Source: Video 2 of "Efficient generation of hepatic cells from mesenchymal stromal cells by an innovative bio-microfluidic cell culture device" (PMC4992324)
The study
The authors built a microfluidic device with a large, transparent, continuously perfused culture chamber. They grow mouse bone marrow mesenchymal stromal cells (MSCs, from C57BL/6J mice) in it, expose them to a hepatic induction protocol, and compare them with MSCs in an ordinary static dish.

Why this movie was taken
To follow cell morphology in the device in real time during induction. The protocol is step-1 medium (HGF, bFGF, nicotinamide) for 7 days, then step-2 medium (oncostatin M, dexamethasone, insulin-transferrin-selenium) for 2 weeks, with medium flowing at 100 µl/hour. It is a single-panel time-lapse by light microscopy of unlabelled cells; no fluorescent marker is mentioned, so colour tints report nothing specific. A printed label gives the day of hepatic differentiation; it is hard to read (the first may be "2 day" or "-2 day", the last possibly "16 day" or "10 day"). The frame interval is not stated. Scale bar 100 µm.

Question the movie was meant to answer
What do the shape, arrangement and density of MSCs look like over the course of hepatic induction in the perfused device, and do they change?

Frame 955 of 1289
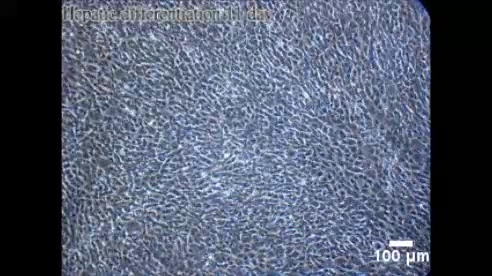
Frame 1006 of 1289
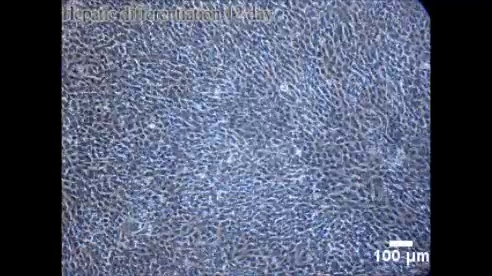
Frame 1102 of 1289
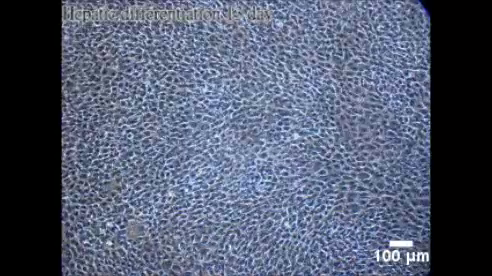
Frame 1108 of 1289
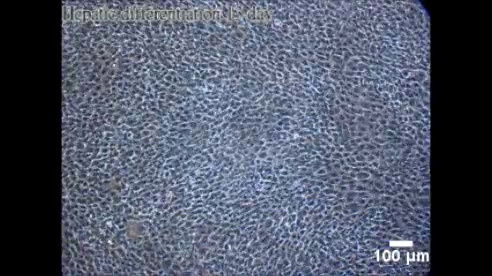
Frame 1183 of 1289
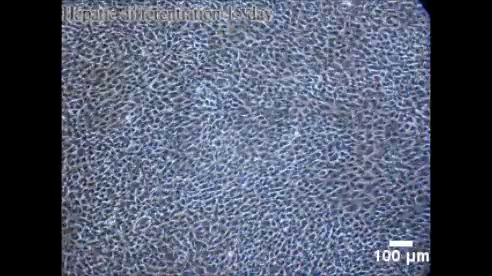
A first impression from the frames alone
Domains in a sealed layer appear to turn in place and merge toward one shared axis. Seen: the steep upper-right domain, stable on about days 4 to 11, loses its direction as cells shorten. By day 16 it runs roughly across the chamber, like the centre. Earlier measurements in the notes put the turn near 65 degrees, with cells shifting only about 10 µm in each half of the period. Known: dense spindle cells form nematic domains that coarsen as defects disappear, usually by cells crawling and sliding. Inference: individual cells round up and re-extend along a neighbour's axis, so order spreads without cells streaming. A flow cue is possible, but flow direction is unknown and 100 µl/h in a large chamber is probably weak shear.

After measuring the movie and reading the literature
Packed stem-cell layer turns its grain together
In one filmed view of one crowded sheet of mouse marrow stromal cells, the local cell axes turned a median of about 50 degrees counter-clockwise (on screen) over roughly four to five days with little measured net movement; why, and whether each cell turned, is untested.

Untested first: there is one view, no focus stack, no labelled cells, no dish movie, and no known flow axis or image handedness. What follows describes one sheet; its cause is inference.

This confluent layer of mouse marrow stromal cells settles into patches of aligned spindles that hold still through about day 11. Over the next four to five days the cells shorten into a cobblestone, partly lengthen again, and their shared axes change. The first reader saw the steep upper-right patch become nearly horizontal. That is real: 100-105° to 172-177°.

The explanation needs correcting. With the black border excluded, 45 of 45 ordered blocks, and 53 of all 54, ended counter-clockwise of where they began, by a median of 54°, centre included. Within single half-day intervals, 4 to 17 blocks went the other way. The final axis, about 19° above horizontal, lies outside nearly all starting axes, so averaging among neighbours in view cannot be the whole story, and half-turn times show no spread from the centre. Merging is nevertheless partly right: alignment rose modestly, 0.73 to 0.80, and blocks farther from the centre turned more (rho 0.64).

"In place" holds for the tissue as measured: 7-10 µm median net movement per roughly 60-frame window, maximum 49 µm, and near-zero integrated rotation. The method reads shifts somewhat low and would miss opposed streams. In the upper right, mid-turn cells point between old and new axes far more than a blend would allow, but about a third of blocks do not exclude a mixture, and order fell by 40% on the way, so some patches may melt and re-form. Texture memory is lost within about a day: whether individual cells swing is not shown. The turn ignores lighting and focus steps, yet sharpness drifted down slowly, so a focus effect stays possible.

Why one direction? An easy axis near 15-20° would send most patches counter-clockwise by the shorter route, and patches farther from it turned more. Flow is a candidate, though the paper's shear is 0.00142 dyn/cm². Against a pure easy axis, 12 of 12 blocks already near horizontal also turned. Handedness, known on small patterned islands, is possible, but long intervals show no turn and one shows a slight clockwise turn.

The paper reports the spindle-to-cuboidal change, not the turn, in the text and Figs 1, 2, 3 and 5 that I read; Figs 4 and 6 were not opened. The nearest work, crisscross C2C12 layers, leaves later reorientation out of scope. Decisive test: several fields in device and dish, with labelled nuclei, focus stacks, rotated flow and known image handedness.

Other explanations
1. Merging onto the centre's axis alone (0.08). For: S rose 0.73 to 0.80; turn size grows with distance from centre. Against: final axis 199° lies beyond nearly the whole start range 100-190°; the centre turned; no timing gradient.

2. Streaming or sheet rotation (0.08). Against: small net displacement and ~0 integrated rotation. Limits: shifts read 15-25% low on a synthetic image; block averages cannot see opposed streams; the real-cell comparison is modest (p90 18 µm over 4 kept frames in the motile phase against 6.4 µm here, though 18 µm over 8).

3. Second layer replacing the first (0.05). Against: upper-right mid-turn distribution unlike a blend. Not excluded in about a third of blocks.

4. Slow focus drift through a twisted multilayer (0.09). Against: the contrast change at 871-901 left the axis at 144-145°, and turn does not follow sharpness steps. For: sharpness declined slowly, 0.738 to 0.692, during the turn. Needs focus stacks.

The next two are causes of a real turn, not alternatives to it.
5. Flow alignment. For: flow is left to right in Fig. 1d; channel walls are near horizontal in the bubble movie. Against: 0.00142 dyn/cm², and the turn starts only about day 11.5 under nominally constant flow. Chamber orientation here unknown.

6. Easy axis. Nearly all starting axes have the shorter route counter-clockwise, so one sense needs no handedness; slope -0.48, r=-0.63. Against: 12 of 12 blocks near horizontal still turned.

Border and lighting artefact: not supported by border-free blocks and by visible cell shapes.

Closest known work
Nearest opened: PMC10019763, crisscross multilayering of C2C12 sheets. Same: dense nematic layer of spindle cells. Differs: layers form by migration with cells keeping their orientation; later reorientation into large parallel domains is mentioned but left out of scope. What is left as new: a measured one-sense turn of the local axes in a dense, unpatterned view without measured net flow.

PMC9922260 (opened): chiral alignment of cell groups. Same: shared handed tilt. Differs: 300 × 600 µm islands at 48 h, tilt relative to an imposed edge.

PMC12677580 (opened): chirality reversal in differentiating C2C12; cites a handedness shift in MSCs going to fat. Differs: end-point tilt on micropatterns.

PMC8478414 (opened): rat fibroblasts go from spindle to compact and realign at low motility. Differs: confined discs, radial border alignment.

PMC9165505 (abstract only): endothelial alignment along or across flow. Differs: flow-imposed. PMC3132757 (abstract only): modelled MSC alignment patterns at high density.

Ten searches of openly licensed titles and abstracts found no match; subscription papers were out of reach.

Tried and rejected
- Regions with the black border inside made the left side appear to turn the other way; rejected after the border-free grid.
- Spread from the centre or a side: no timing gradient.
- Turn rate follows motility: rho 0.28, p 0.19 after frame 433; not supported.
- Two-population blend: poor fit in the upper right, not excluded in 31-38% of blocks.
- Focus or brightness steps: no link, but sharpness drifts down slowly.
- The summed stepwise turn of 121° in a check counts overlapping steps and is not an angle; not used.
- Following cells by eye at 4.5 µm/px: a large flat cell seems to stay put while the grain around it turns, in one crop; small cells could not be followed.

